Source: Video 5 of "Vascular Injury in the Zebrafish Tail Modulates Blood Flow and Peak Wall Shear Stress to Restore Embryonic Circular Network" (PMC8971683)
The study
The authors cut off about 100 µm of the posterior tail of zebrafish embryos at 3 days post fertilization, then follow blood flow, wall shear stress, Notch signalling and the vessels near the cut for four days.

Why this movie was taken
To view blood flow together with arterial identity in the amputated tail. Single panel, labelled Flt1:tdtomatoe, 4 dpa (days post-amputation). Red is the flt1 reporter, marking arterial endothelium; grey appears to be transmitted light. Printed labels: DLAV (dorsal longitudinal anastomotic vessel), SeA and SeV (segmental artery and vein), DA (dorsal aorta), PCV (posterior cardinal vein) and Loop; white arrows are added. The cut end is at the right. Treatment is not printed; probably an untreated or DMSO control. Frame interval and scale are not given.

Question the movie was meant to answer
Where does blood move in the amputated tail at this stage, and how does that relate to the flt1-labelled vessels?

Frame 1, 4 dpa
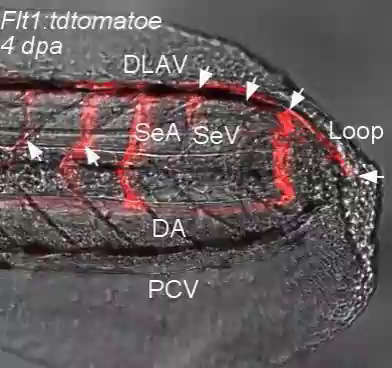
This is the trunk-tail circulation of a zebrafish larva, about 7 days old, four days after the tail tip was removed. Normally the dorsal aorta (DA) carries blood tailward and much of it turns at the tip into the posterior cardinal vein (PCV). Segmental arteries (SeA) send a share up to the DLAV, and segmental veins (SeV) drain it to the PCV. Amputation cuts the terminal turn, so blood must find another way back. The movie asks whether that route runs through arterial endothelium, reported by flt1, which encodes a VEGF receptor that largely acts as a decoy.

The stump has closed under continuous epidermis, and arterial-type endothelium extends into the tissue at the cut end. The last segmental vessel is strongly flt1-positive from the DA to the DLAV, and beyond it a thin flt1-positive loop curves toward the wound margin, where the label stops. The vessel may end there or continue as flt1-negative, probably venous, endothelium. The DA is only faintly labelled, the SeV has just a dorsal labelled stub, and the PCV is essentially negative. The dark bands along the DLAV and above the PCV are probably melanophore pigment, not blood. One still frame cannot show which vessels are perfused.

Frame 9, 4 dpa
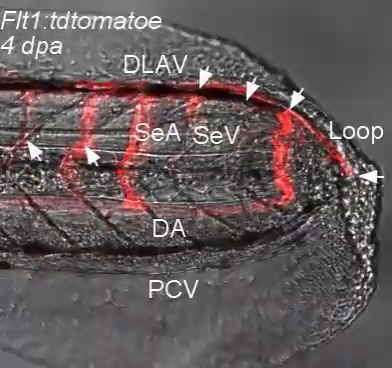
Blood is circulating through the stump from the start. Erythrocytes show only as fine moving grains in transmitted light, but they run tailward in the DA and headward in a flt1-negative channel just ventral to the lower pigment band, which is therefore the PCV. Cells rise in the SeA and descend in the SeV, so these two segmental vessels already run in opposite directions, artery up and vein down. The next labelled vessel toward the head also carries cells downward.

A few cells descend slowly between the SeV and the last segmental vessel, where no flt1-positive vessel lies, so an unlabelled segmental vessel probably runs there. In so few frames, flow inside the last segmental vessel and the loop cannot be read, perhaps because their strong label lowers the contrast of passing cells.

The vessels keep their course and flt1 label, as expected over a short clip, because endothelial migration and reporter changes usually take hours. The dark bands stay fixed, which supports reading them as pigment.

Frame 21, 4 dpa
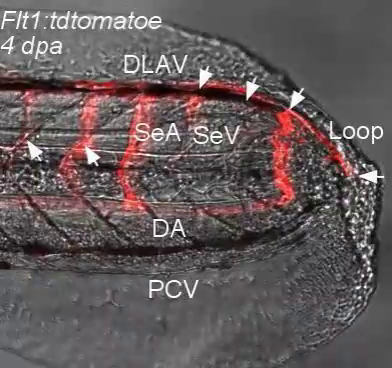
The severed aorta still delivers blood toward the stump. Erythrocytes stream tailward in the DA, and faint upward movement appears in the lower part of the last segmental vessel, so the aorta's last stretch probably empties into it. The flt1 label dims briefly just before that vessel's strongly labelled base, but the layout fits one arterial route: tailward in the DA, then up toward the DLAV, replacing the lost terminal turn.

The return side is clearer. In the DLAV just tailward of the SeV, cells move headward, while cells leaving the top of the SeA move tailward; both streams converge on the SeV, which carries them down. The unlabelled vessel between the SeV and the last segmental vessel also carries cells down, more slowly and in single file, and the PCV takes blood headward. Two arterial vessels thus appear to flank and feed the veins between them.

The network keeps its course and flt1 label. Whether blood enters the loop is not yet clear.

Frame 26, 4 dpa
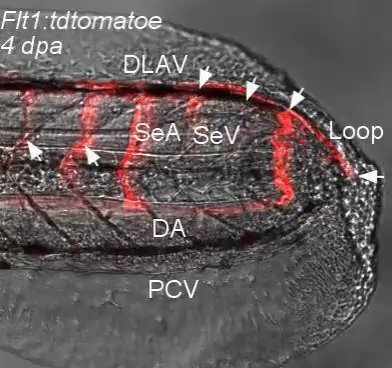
Flow separates two segmental vessels that look alike by label. Cells rise in the SeA, which keeps strong flt1 label down to a broadened base on the DA, as expected of an artery branching from it. In the next vessel toward the head, also well labelled dorsally, cells move down from the DLAV. Its label weakens as it bends toward the DA, with no clear junction, so this vessel is functionally a vein despite its arterial-type upper wall.

That arrangement has a known origin: in other zebrafish work, venous sprouts from the PCV join existing arterial segments, which then lose their link to the DA and become veins (PMC6737902). The SeV fits the same description, with downward flow and only a dorsal labelled stub. flt1 label in the upper part of a segmental vessel therefore does not predict the direction of blood; label continuing to the aorta is the better guide here.

The network itself does not remodel over these few frames.

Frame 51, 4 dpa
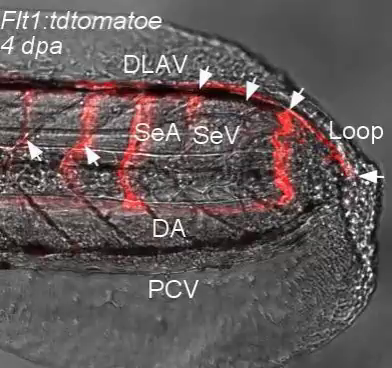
The SeV works as a drain. Erythrocytes enter it from the DLAV, pass down through the short flt1-positive dorsal part, and continue through an unlabelled vessel that kinks headward at mid-height and then bends back to reach the level of the DA. The label fades out along the way, but the lumen does not end: flt1-negative, probably venous, endothelium carries the blood on.

Blood also passes tailward in the DA beyond the SeV, and cells rise in the lower part of the last segmental vessel, so the proposed aortic route is open at least that far. In the unlabelled vessel between the SeV and the last segmental vessel, single cells descend at less than half the speed of those in the SeV.

DA speed rises and falls about every 18 frames, probably with the heartbeat. At two to three beats per second, a frame would last roughly a fiftieth to a fortieth of a second. No remodelling is expected, or seen, in so short a time.

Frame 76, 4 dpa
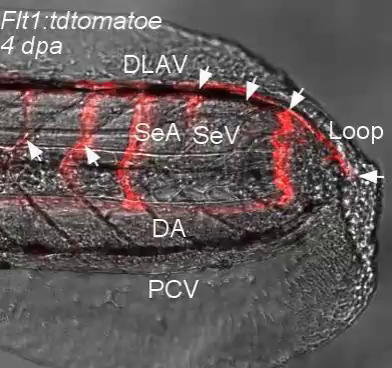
Blood keeps to the same routes: tailward in the DA, down the SeV and the unlabelled vessel tailward of it, and headward in the PCV. The SeA carries only occasional cells upward, whereas the SeV is crowded, as expected of a vein collecting from both sides along the DLAV. Upward flow in the last segmental vessel is not clear over this interval.

The loop may not be a simple unbranched tube. Short flt1-positive spurs lie along its inner side near the wound margin, and faint labelled specks sit between it and the upper part of the last segmental vessel. They persist throughout, so they could be small sprouts or cross-connections left from vessel regrowth, although they neither extend nor retract here. Endothelium bulging out of the focal plane could look similar. No cell can yet be followed along the loop's labelled length, and its strong label together with coarse image compression could hide sparse cells.

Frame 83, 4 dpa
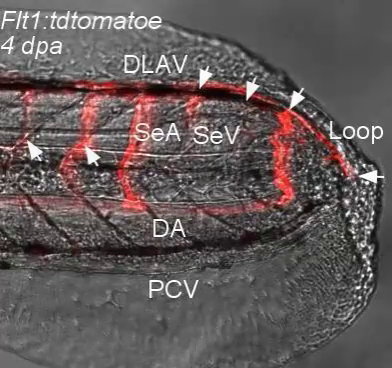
The headward vessel's venous route can be followed further. Cells from it pass the level of the DA and continue down to the PCV, through tissue with no flt1 label, which completes a path from DLAV to vein. No cell is traceable in the SeA during these few frames; its traffic is sparse and intermittent, so this does not mean it has closed.

The stable anatomy explains the segmental vessels' shape. The SeA and the headward vessel both kink headward at mid-height, as does the unlabelled part of the SeV. Fixed dark lines slope tailward from near the DA toward the PCV. These lines are probably somite boundaries (myosepta), whose chevron shape segmental vessels normally follow as they grow. The lines carry no moving cells, and the blood runs past them on a steeper course, although pigment along a boundary could look similar.

The bend therefore reflects guidance and says nothing about identity: artery and vein share it, and only the direction of flow tells them apart.

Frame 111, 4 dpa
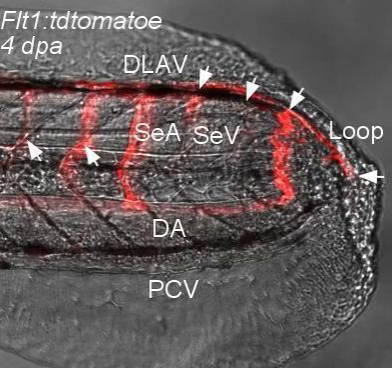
The return side now shows how the cut end is bridged. At the loop's labelled tip, cells move ventrally along the wound margin, turn headward below the pigment, and join the PCV. The loop is therefore not a dead end: it continues as a flt1-negative, probably venous, vessel. Flow near the tip is slow and quickens as the PCV runs headward, as expected when side branches add blood. The PCV runs just ventral to the lower pigment band; its printed label sits farther ventrally, over the fin fold.

The supply side is also clear. Cells pass tailward through the caudal DA, turn into the last segmental vessel and rise. From its upper part some continue to the DLAV, and others move off its tailward side through the labelled specks, toward the loop. Cells cannot be followed along the loop's upper stretch, so how they reach its tip is inferred.

The network keeps its course and flt1 label.

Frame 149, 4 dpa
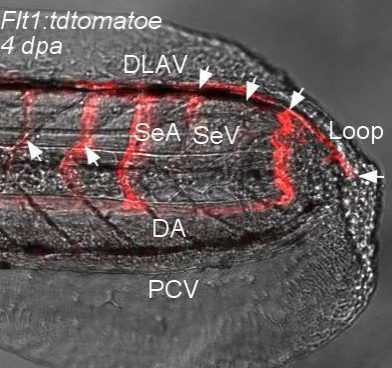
The last segmental vessel is working as an artery. Cells enter it from the caudal DA, rise to the DLAV and turn headward; some then descend in the unlabelled vessel, two passing its middle over this interval, and more go on to the SeV. Speed in the DA swings strongly with each pulse, about every 18 frames, and that in the PCV less so, which matches the stronger pulsation of arteries in other zebrafish embryos (PMC6294260).

This vessel differs in form from its neighbours. It rises almost straight, with a ragged outline and no clear headward kink, whereas the unlabelled vessel beside it does kink. Paired fixed lines above the DA, probably the notochord's lower edge, fade near it, so it may climb close to the notochord's cut end, where chevron-shaped somite boundaries are incomplete. Regrowth could produce this shape, as could a surviving artery distorted by injury. In the study's movie from the day of amputation a flt1-labelled vessel already stands at the stump edge, which favours a survivor if it is the same vessel.

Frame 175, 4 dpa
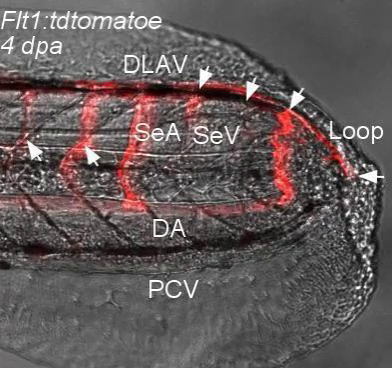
Blood crosses the place where the DA changes its label. Cells run tailward in the aorta past this point and on toward the last segmental vessel, although their signal is weaker than farther headward.

The DA does not gain flt1 label gradually toward the stump. Its label steps up below the SeV, and the step stays put throughout. A probable somite boundary crosses there, and so does the stream of cells descending from the SeV on its way to the PCV. Tailward of the step, the aortic endothelium may express more flt1, perhaps because these cells regrew or see different flow after amputation. A narrower vessel whose labelled walls lie closer to the focal plane, uneven reporter expression, or shading by the crossing vein and overlying tissue could produce the same pattern. With only this stage shown, the step cannot be tied to injury.

The SeA sends a few cells up to the DLAV and tailward to the SeV.

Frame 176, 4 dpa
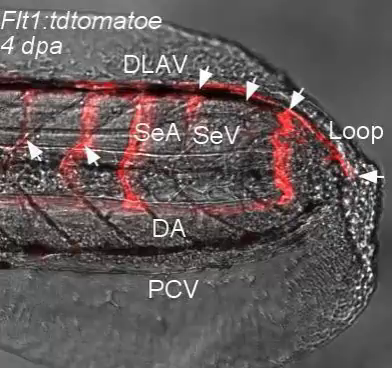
Circulation continues in the DA, SeV and PCV, but a single frame step is too short to add to the routes already followed. The image as a whole is refreshed between these two frames, so small differences in grain and label carry no biological meaning.

The arterial-type network keeps its course and flt1 label. The label's constancy is weak evidence for vessel stability, since a single fluorescence image may have been overlaid on the transmitted-light movie.

Between the SeA and the last segmental vessel, just above the DA, fixed rounded outlines lie between two long bright lines. These are probably large vacuolated notochord cells within the notochord's dorsal and ventral edges. They do not drift while blood streams beneath them in the DA, so they serve as a fixed reference for that flow. Both lines fade near the last segmental vessel, which supports the idea that this vessel climbs close to the notochord's cut end. Overlying muscle could also produce some of these outlines.

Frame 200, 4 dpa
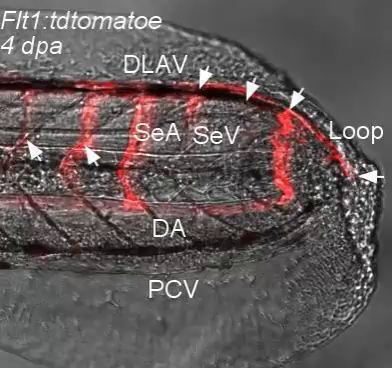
Blood leaves the loop's labelled tip through the regenerating stump. Cells at the tip move ventrally along the wound margin and then headward toward the PCV, where no flt1 label is present, so flt1-positive endothelium gives way there to flt1-negative, probably venous, endothelium. Flow in the DA, SeV and PCV continues, and a cell descends the unlabelled vessel tailward of the SeV. Upward flow in the last segmental vessel is not readable over this interval.

The loop's label ends beside a dense band of bright, rounded cells that caps the stump and continues ventrally along the wound edge. This band is probably thickened wound epidermis with regenerating mesenchyme beneath it. It could supply VEGF or other cues that drew endothelium toward the margin, where it could have met a sprout from the vein; nothing here tests that, and the tip does not advance. The join between label and unlabelled vessel is therefore an arterial-to-venous boundary already in use, not a growing front.

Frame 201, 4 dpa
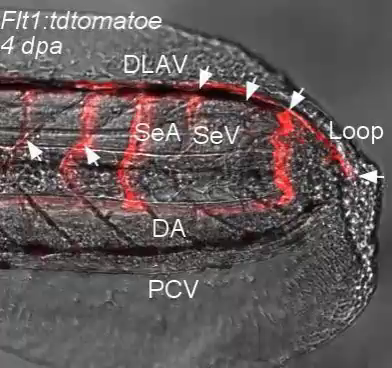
The SeA appears to be two arteries seen together. In its dorsal half, a bright flt1-positive strip runs beside a fainter, softer band on its tailward side, and both reach the DLAV. Cells seen rising here earlier in the clip use two parallel tracks, one along the strip and one along the band. Zebrafish have segmental vessels on the left and right of each somite boundary, so the fainter band is probably the opposite-side partner, lying deeper and out of focus, and both sides carry blood upward. Two lanes in one wide vessel are less likely but not excluded.

If two sides are superimposed, the SeV's short dorsal label could also belong partly to an opposite-side vessel. The blood in it nevertheless descends.

In this single frame step, streaming remains evident in the PCV and SeV, but the step is too short to show more. The network keeps its course and flt1 label.

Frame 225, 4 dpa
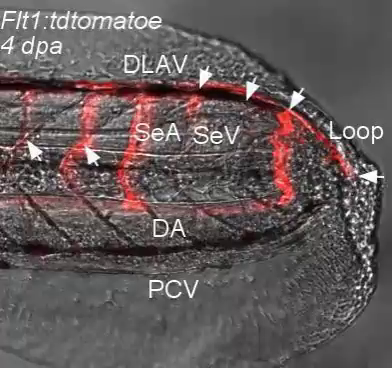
Blood continues down the SeV, whatever its label says. Cells enter from the DLAV, pass the flt1-positive dorsal part and go on below it, while the DA runs tailward, the PCV headward, and a single cell descends through the middle of the unlabelled vessel tailward of the SeV. Slow ventralward movement also continues from the loop's tip along the wound margin.

The SeV's dorsal flt1 label looks slightly shorter at its lower end, but the change is within the flicker and is not evidence that its endothelium is losing arterial identity. tdTomato is a stable protein that usually persists for many hours or longer after its promoter is turned down, so a real loss should not show in a short clip. That persistence also affects how the label is read: in a vein carrying blood down, the dorsal signal could be carried over from cells that were arterial before a venous connection formed. Current flt1 expression or an overlapping opposite-side vessel would look the same.

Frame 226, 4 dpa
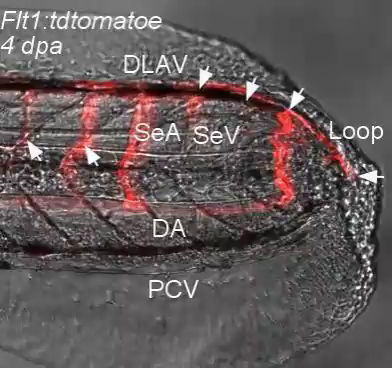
The DLAV is the crossover between arterial and venous segmental vessels, and its flt1 label is uneven: it dims between the SeA and SeV, where the dark pigment band is thick, and is clearer on either side. The gap keeps its place, so melanophores probably absorb light from a continuous endothelium there, although locally low flt1 expression could look the same.

The dim stretch is open. Earlier in the clip, cells from the SeA moved tailward through it and met cells coming headward from the last segmental vessel, and both streams turned down the SeV. Blood that rises at the stump therefore need not travel far headward: it can drain through the unlabelled vessel or the SeV, the first two descending vessels it meets.

The SeV's dorsal label shows no progressive shortening, which supports treating its earlier change as flicker. A single frame step is too short to show flow afresh, and the network is otherwise unchanged.

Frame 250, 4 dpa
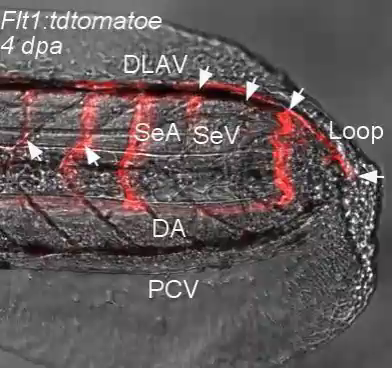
Flow and label together sort the segmental vessels into arteries and veins. The SeA, labelled all the way to the aorta, carries cells up. The SeV, labelled only dorsally, carries cells down, and so does the next vessel headward of the SeA, whose label weakens ventrally. The headmost vessel in view is labelled from the DLAV to about mid-height and then becomes faint and patchy; no cell can be followed in it, so its direction stays open. A general loss of signal toward the ventral side would not spare the SeA.

This fits mixed veins. In other zebrafish embryos, venous endothelium from the PCV migrates up against the flow and displaces arterial cells, and when flow is reduced the dorsal part stays arterial (PMC6294260). Carried-over tdTomato could add to the dorsal label here.

The DA and PCV keep streaming in opposite directions, and another cell descends the unlabelled vessel near the stump. The network keeps its course and flt1 label.

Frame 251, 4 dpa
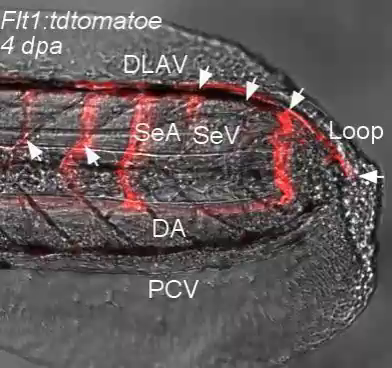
The spacing of the segmental vessels explains the unlabelled one. The four flt1-labelled vessels farther forward are evenly spaced, as expected of one per somite boundary, but the gap between the SeV and the last segmental vessel is clearly wider. The vessel that has been carrying cells down through this gap fills the missing position: it leaves the DLAV close to one of the added arrows, kinks headward like its neighbours, passes the DA and heads toward the PCV. It is thus a segmental vein lined by endothelium with no visible flt1 label, and it drains the DLAV close to the stump.

Its cells pass one at a time and far more slowly than those in the SeV, so it takes the smaller share of the return. The arrows' meaning is not stated, but they fall at the tops of the SeV, this vein and the last segmental vessel, as if marking this exchange.

One frame step adds little more; the network keeps its course and flt1 label.

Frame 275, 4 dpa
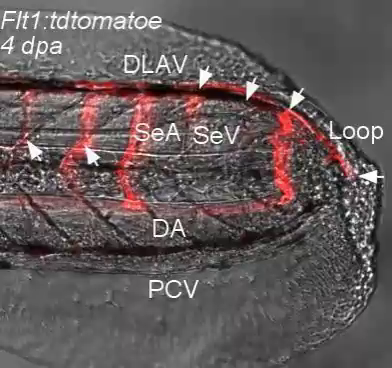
The SeV's lower part crosses the aorta at the step in DA label. A faint, short streak lies there, almost directly beneath the SeV and extending a little below the DA. Cells descending from the SeV reach exactly this place, and beyond it weaker movement leads down to the PCV, so the streak probably marks the vein passing beside the aorta. Its contrast would then rise and fall with passing cells, although a somite boundary and compression may add to it. The step in DA label might partly reflect this overlying vessel.

The SeV therefore links the DLAV to the PCV without opening visibly into the DA, as a segmental vein should. Flow continues in the DA, PCV and DLAV, and one cell passes the middle of the unlabelled vein.

The SeV's dorsal flt1 label looks slightly fuller again, which supports treating its earlier shortening as flicker rather than a change in endothelial identity.

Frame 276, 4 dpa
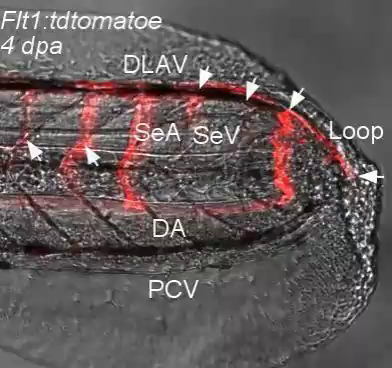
The aortic entrance to the last segmental vessel is open although its label is uneven. The aortic flt1 label dims briefly just before the strongly labelled base of the vessel, in both frames, but cells seen earlier in the clip passed through this turn and rose in the vessel. The dimming therefore does not mark a closed gap. The turn may leave the focal plane, lie under tissue that absorbs light, or be lined by cells expressing little flt1; a narrow connection would also look like this.

The faint streak crossing the DA below the SeV remains weak, while the dark line sloping tailward from the same place is fixed. They are probably two structures: the sloping line a somite boundary, and the streak the SeV's crossing, where cells were seen to pass.

The network keeps its course and flt1 label, and a single frame step cannot show flow afresh.

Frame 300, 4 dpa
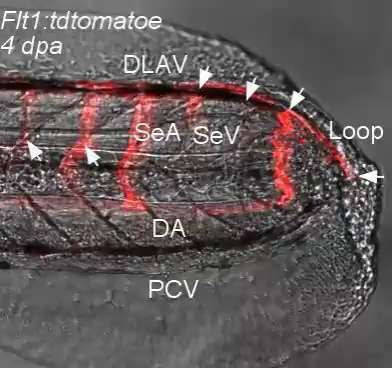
The circulation holds the same pattern to the end. Blood runs tailward in the DA, giving its contents a faintly streaked look beside fixed probable notochord cells, and returns headward in the PCV. Cells still descend the SeV, the headward vein and the unlabelled vein near the stump, and move headward in the DLAV toward the SeV.

In the more strongly labelled DA tailward of the step, and in the last segmental vessel, movement is now faint. This need not mean that blood slows or stops there: earlier in the clip cells passed through both, and the label and heavier compression could mask small changes. Fewer erythrocytes may also reach this end of the aorta.

The arterial-type network keeps its course and flt1 label, so neither remodelling nor a change in endothelial identity is visible.

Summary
In an intact larval tail, the dorsal aorta (DA) carries blood tailward and turns into the vein at the tip. Segmental arteries supply the DLAV, and segmental veins drain it. Amputation removes the terminal turn. By 4 dpa, the only time shown, the stump is closed and perfused again. Blood runs tailward in the DA, turns up the flt1-positive last segmental vessel and reaches the DLAV. There it moves headward and descends two veins: an unlabelled one near the stump, where cells pass slowly in single file, and the busier SeV, which also receives blood brought by the SeA. At the loop's labelled tip, cells move around the wound margin through flt1-negative endothelium into the PCV, which returns all of this headward.

The routes, vessel courses and flt1 label do not change; apparent changes in SeV label were flicker. DA speed pulses about every 18 frames. If that is a heartbeat of two to three per second, the clip lasts roughly 6 to 8 seconds, too short for remodelling.

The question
The movie answers it. Blood ascends the vessels labelled down to the aorta (SeA and last segmental vessel). It descends those whose label fades ventrally (SeV and the vessel headward of the SeA) or is absent (the vein near the stump), and it returns in the unlabelled PCV. Label continuing to the DA therefore goes with arterial flow, but dorsal label alone does not, since two veins have it. Flow is clearest in the DA, SeV, DLAV beside the SeV, and PCV. It is fainter in the SeA, caudal DA and last segmental vessel, where it shows best in the middle of the clip. It is not securely readable along the loop's upper stretch or in the headmost vessel, so the loop's supply from the last segmental vessel is inferred.

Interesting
1. The loop's tip joins flt1-negative endothelium that carries blood to the PCV, so by 4 dpa it is part of a new terminal circuit. In the study's 2-dpa movie, of a larva with the same vessel layout, the loop is shorter and no flow is seen along this margin. I am confident of the flow at the tip, less so that the loop supplies it. Daily imaging of one larva with a pan-endothelial reporter and microangiography, with and without VEGF receptor inhibition, would test it.

2. Veins keep arterial label dorsally. This could reflect arterial cells not displaced by venous ones, which in other embryos happens when flow is reduced (PMC6294260), or carried-over tdTomato or overlapping left and right vessels. Confidence in the flow directions is high, in the cause low to moderate. Imaging flt1 with flt4 in three dimensions while tracking erythrocytes would test it.

3. The DA's flt1 label steps up where the SeV crosses it, and erythrocyte movement is weaker tailward of that point. The tailward endothelium may have regrown or experience different flow, or the crossing vein or focus may create the step. Confocal stacks of amputated and uncut siblings with flow tracking would separate these.

